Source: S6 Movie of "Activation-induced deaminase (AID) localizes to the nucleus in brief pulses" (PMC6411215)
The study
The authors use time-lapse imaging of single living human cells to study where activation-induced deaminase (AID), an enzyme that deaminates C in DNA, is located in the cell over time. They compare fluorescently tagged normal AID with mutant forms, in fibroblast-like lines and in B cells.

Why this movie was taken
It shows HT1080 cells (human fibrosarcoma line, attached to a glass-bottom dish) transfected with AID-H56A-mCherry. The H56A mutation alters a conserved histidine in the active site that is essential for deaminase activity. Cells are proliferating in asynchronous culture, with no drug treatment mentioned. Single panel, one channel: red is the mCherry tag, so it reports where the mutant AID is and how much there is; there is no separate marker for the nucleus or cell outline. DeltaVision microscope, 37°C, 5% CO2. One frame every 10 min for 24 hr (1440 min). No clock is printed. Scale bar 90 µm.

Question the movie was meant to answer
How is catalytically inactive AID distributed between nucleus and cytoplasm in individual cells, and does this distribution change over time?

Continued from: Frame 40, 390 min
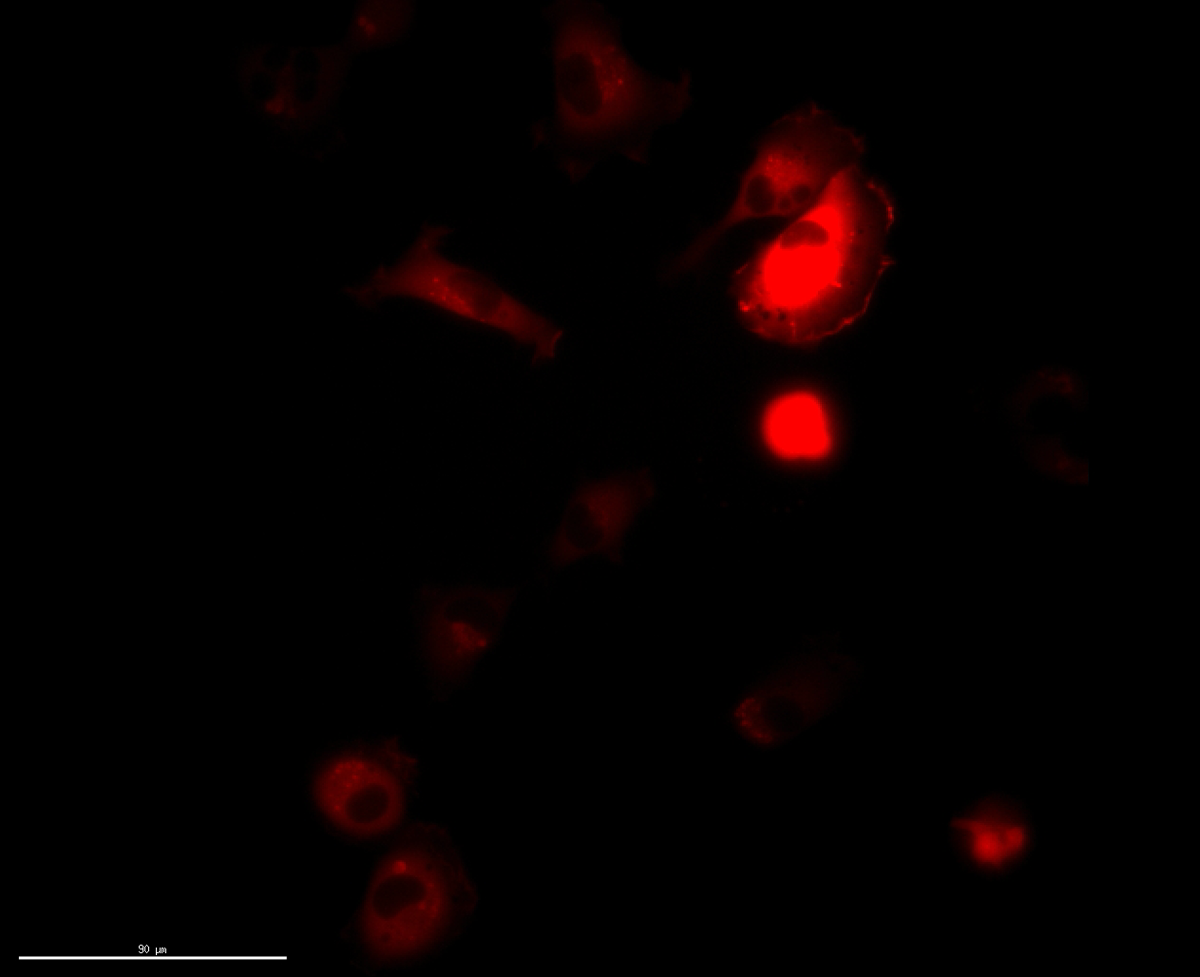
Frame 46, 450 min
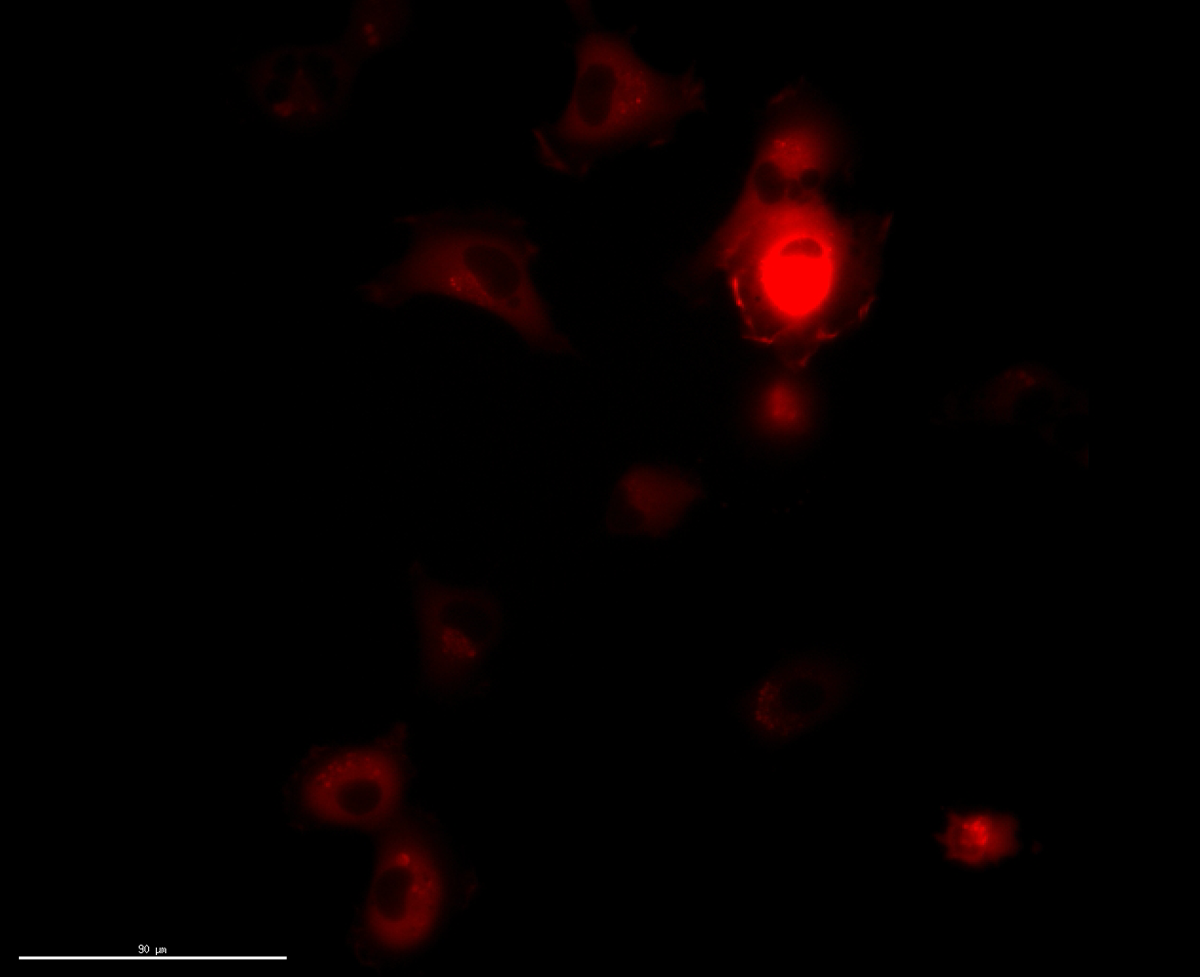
The puncta-rich round cell has probably died by membrane rupture. It shifts between oval and nearly spherical until 430 min, then loses about nine-tenths of its AID-H56A-mCherry signal within a single 10-min interval, leaving a dim, blurred remnant at 440-450. Degradation would hardly be that fast, so soluble protein probably leaked out, leaving bound or aggregated material; moving out of focus could add to the dimming. With no daughters seen, the mitosis I favoured at 340 min is now unlikely to have been completed, though death during mitosis remains possible.

The upper of the two early daughters, just below the dead cell, lets go of its sister's side and contracts toward the remnant by 450 min. It keeps a dim nucleus even when compact, so thicker cytoplasm alone need not hide the shadow. The brightest cell gathers its cytoplasm into a rounder mass, which probably narrows its shadow by covering the nucleus, while ruffles persist at its edge.

The left cell broadens out of its spindle shape and its dim nucleus clears again by 400 min. The lower early daughter still excludes the protein. The compact cell remains irregular and becomes grainy by 450, its fate open.

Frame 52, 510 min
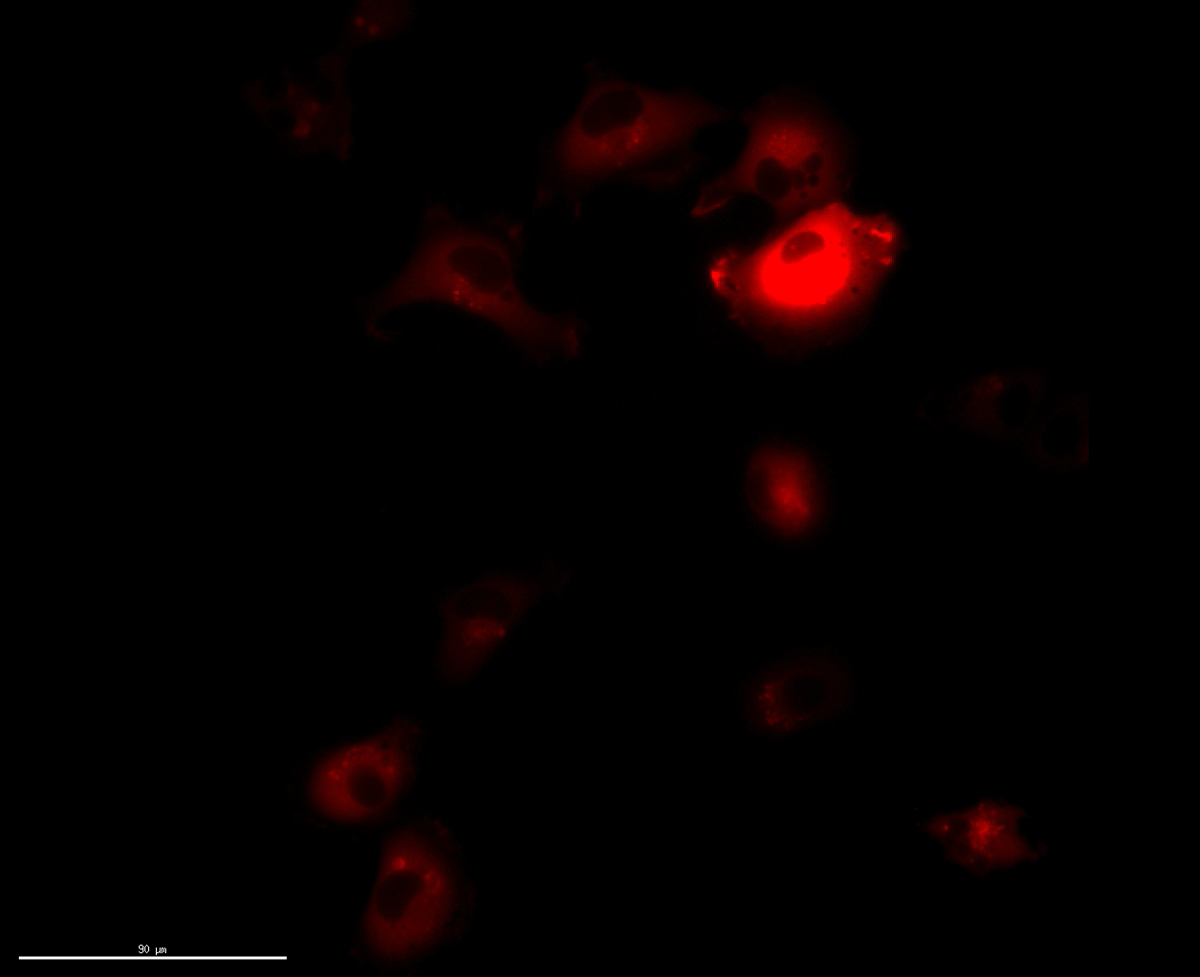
A living cell appears to have picked up the remnant of the dead puncta-rich cell. The upper early daughter crawls over, touches the remnant by about 480-490 min and overlaps it by 500; at 510 both form one oval with a bright core, displaced about 20 µm to the daughter's side. Engulfment (efferocytosis) would fit, but so would adhesion and dragging, or simple overlap. The daughter keeps a dim nucleus throughout, visible beside the core at 510, so its contraction was not mitotic entry and the core is not nuclear AID.

The brightest cell shifts its ruffles from a broad rim to two opposite ends, suggesting a new protrusion axis, and its nuclear shadow persists. Its upper neighbour, now separating from it, shows several sharp dim ovals beside the nucleus, still either vacuoles or extra nuclear lobes.

The compact cell spreads into a star-shaped outline with bright granules and dark compartments, again favouring respreading, though this failed before. Its tag has become more punctate, perhaps by lysosomal delivery or aggregation. Other resolved nuclei stay dim, so exclusion continues at 510 min.

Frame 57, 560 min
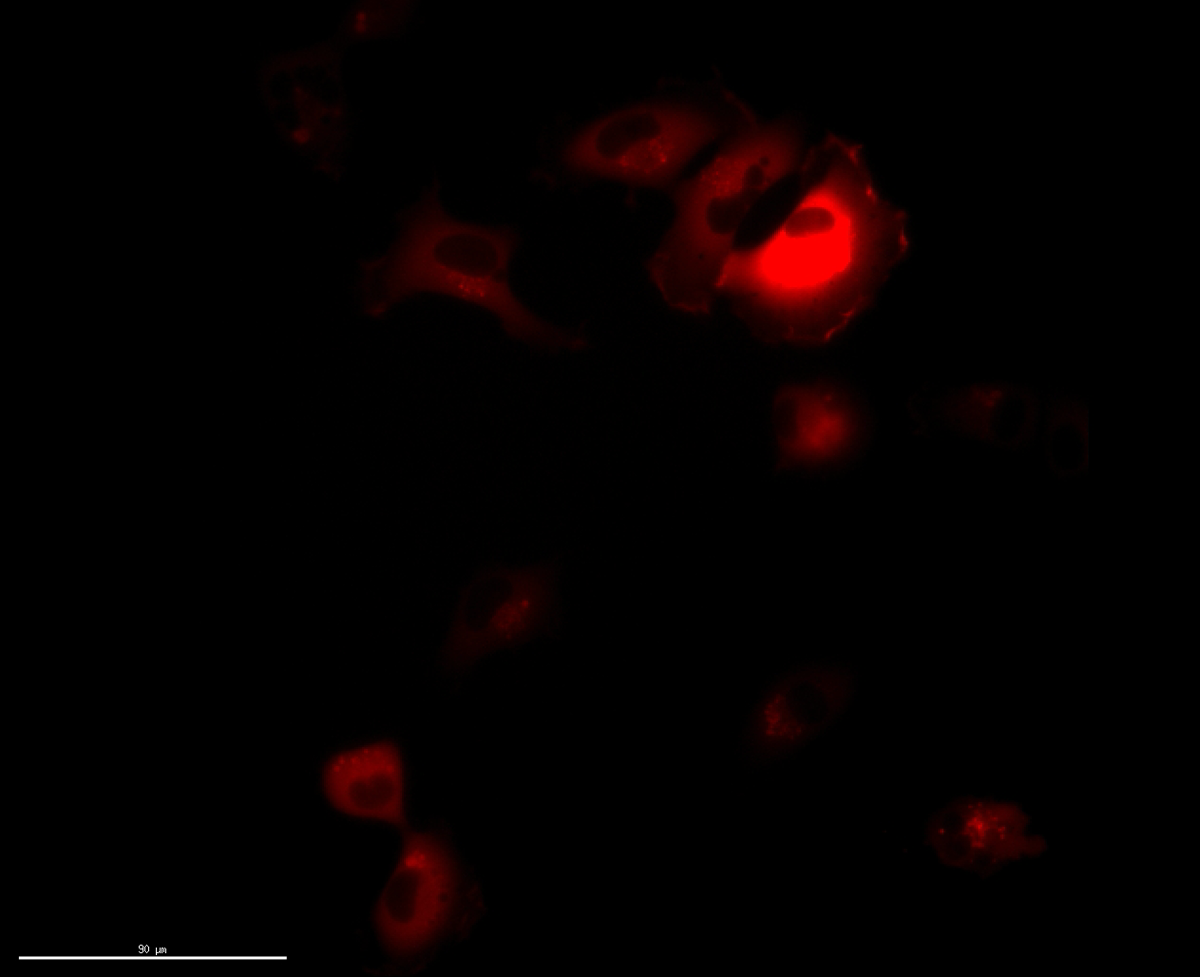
The brightest cell repolarises, replacing its two opposed ruffling ends with one broad lamella. The lamella fans out by 540-550 min on the side away from its upper neighbour, while the facing side straightens along a cell-free gap. Actin-driven protrusion away from a contact would fit contact inhibition of locomotion, but the neighbour also spreads a thin lamella along that gap. The bright rim is probably cytoplasm thickened in ruffles, not AID recruited to the membrane. Nuclei stay dim in both cells through this remodelling.

The bright core from the dead cell travels with the upper early daughter, roughly 25 µm toward the cluster. That weakens simple overlap, leaving engulfment or firm adhesion. The daughter sends out a thin lamella around 530 min and draws it in by 560, while its dim nucleus stays visible beside the core.

The compact cell loses its star-shaped arms and becomes rounder, with small dark gaps and one stubby projection. Respreading has again failed to last, though the cell keeps its tag, so there is no sign of rupture.

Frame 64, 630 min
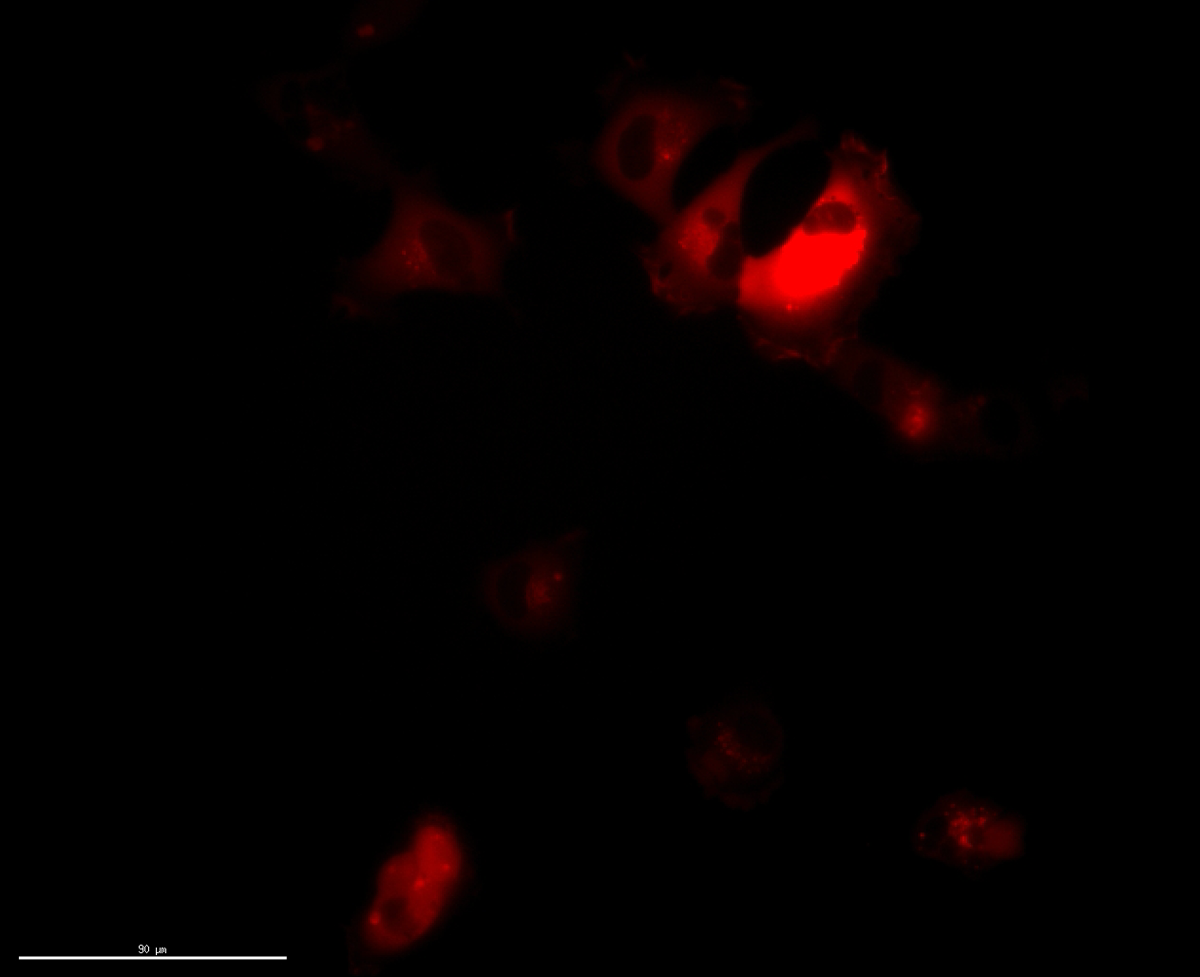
Two cells that have lain side by side since the start now begin to change, and the upper one probably enters mitosis. Its nucleus is still dim at 560 min although the cell has already contracted; by 570 it is a smooth sphere with no shadow, again lost within one interval. It shifts about 20 µm onto its partner between 580 and 600, elongates by 620 and forms two bodies by 630, probably daughters. These cells are not progeny of the early division, so a full cycle need not have passed. The partner keeps a dim nucleus.

The upper early daughter, carrying the dead cell's core, reaches the brightest cell's lamella by 600 min and elongates. Its dim nucleus stays separate from the core, which shows that the core is not nuclear AID but not whether it was engulfed.

The left cell's nucleus brightens modestly from 600 to 620 min with no change in area or total tag, perhaps a weaker nuclear entry.

The gap beside the brightest cell widens into a smooth oval, from cells contracting between persistent contacts or an invisible, untransfected cell wedged there. Both bordering cells keep the mutant cytoplasmic, though the brightest nucleus's shadow becomes two-lobed.

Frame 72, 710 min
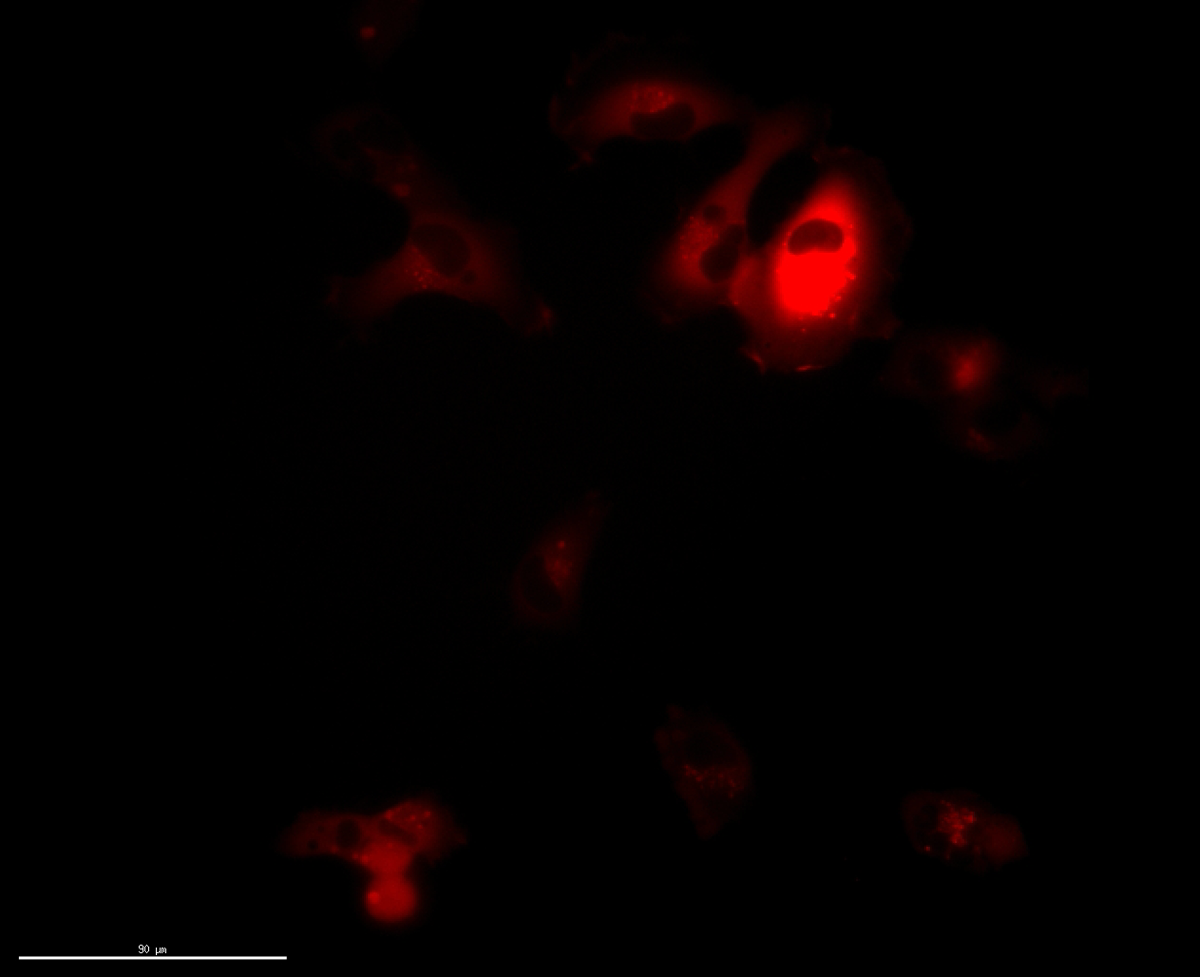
The upper cell of the side-by-side pair has divided, and the lower one follows. Two small dim nuclei, one in each new daughter, appear by 650-660 min and a cleft separates the daughters at 670, so exclusion returns within about 30 min of their split. One daughter flattens and extends a process. The lower cell still has a dim, folded nucleus at 680, then becomes a sphere without a shadow at 690-700. By 710 a broad constriction divides it into two bodies, probably cytokinesis. As in the earlier divisions, the shadow vanishes within one interval, which fits envelope breakdown.

The cell at the top of the cluster swings outward and broadens its lamella, opening its gap with the middle cell. The brightest cell's oval gap narrows, and a crescent-shaped ruffle flares at 660-670 min, then weakens. Its nuclear shadow consolidates into one kidney shape, suggesting a covering fold rather than two nuclei.

The dead cell's core moves about 20 µm and lies between two dim nuclei, its carrier's on one side and that of a faint cell near the right edge on the other. Mutant AID remains mainly cytoplasmic wherever nuclei are resolved.

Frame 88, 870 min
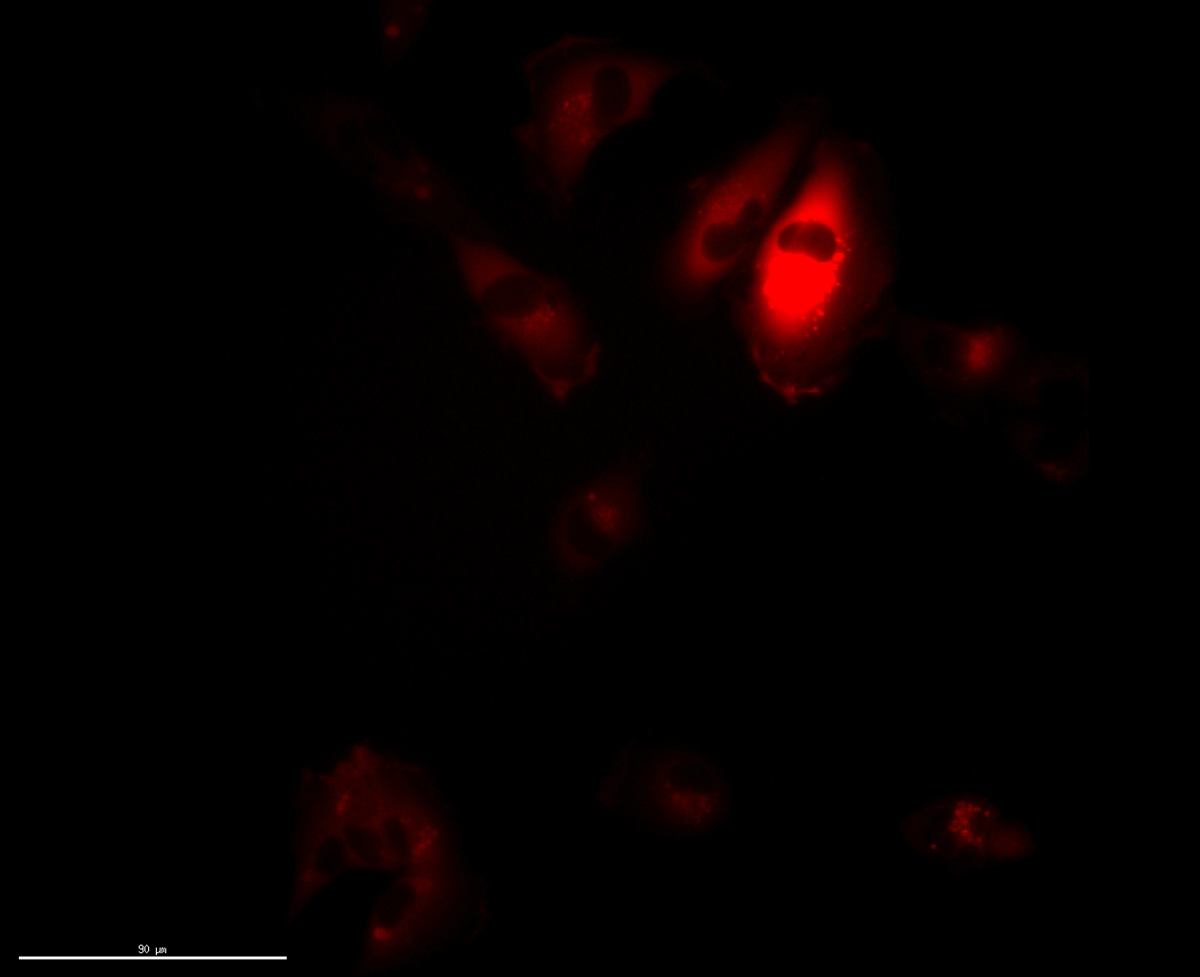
The lower cell of the pair completes its division, leaving four cells where there were two. Its halves are joined by only a thin neck at 720 min and a bridge by 740, then draw together and flatten. A dim nucleus shows in the lower daughter by 740 and in both by about 760, some 30-50 min after the constriction began. Four dim ovals persist to 870, two from each division, so each daughter nucleus again excludes the inactive AID.

The two faint cells by the dead cell's core separate as one moves to the right edge. The core stays beside the nucleus of the upper early daughter, identifying its likely host, though engulfment is unproven.

The left cell withdraws its side arm and polarises into a spindle with a ruffled front, keeping its nucleus dim. The oval gap closes to a slit by about 790 min as its bordering cells come together. In the middle cell, the small oval now adjoins the nucleus, favouring a lobe or micronucleus over a vacuole. A bright streak crosses the brightest nucleus, again probably a fold. Inactive AID remains mainly cytoplasmic.

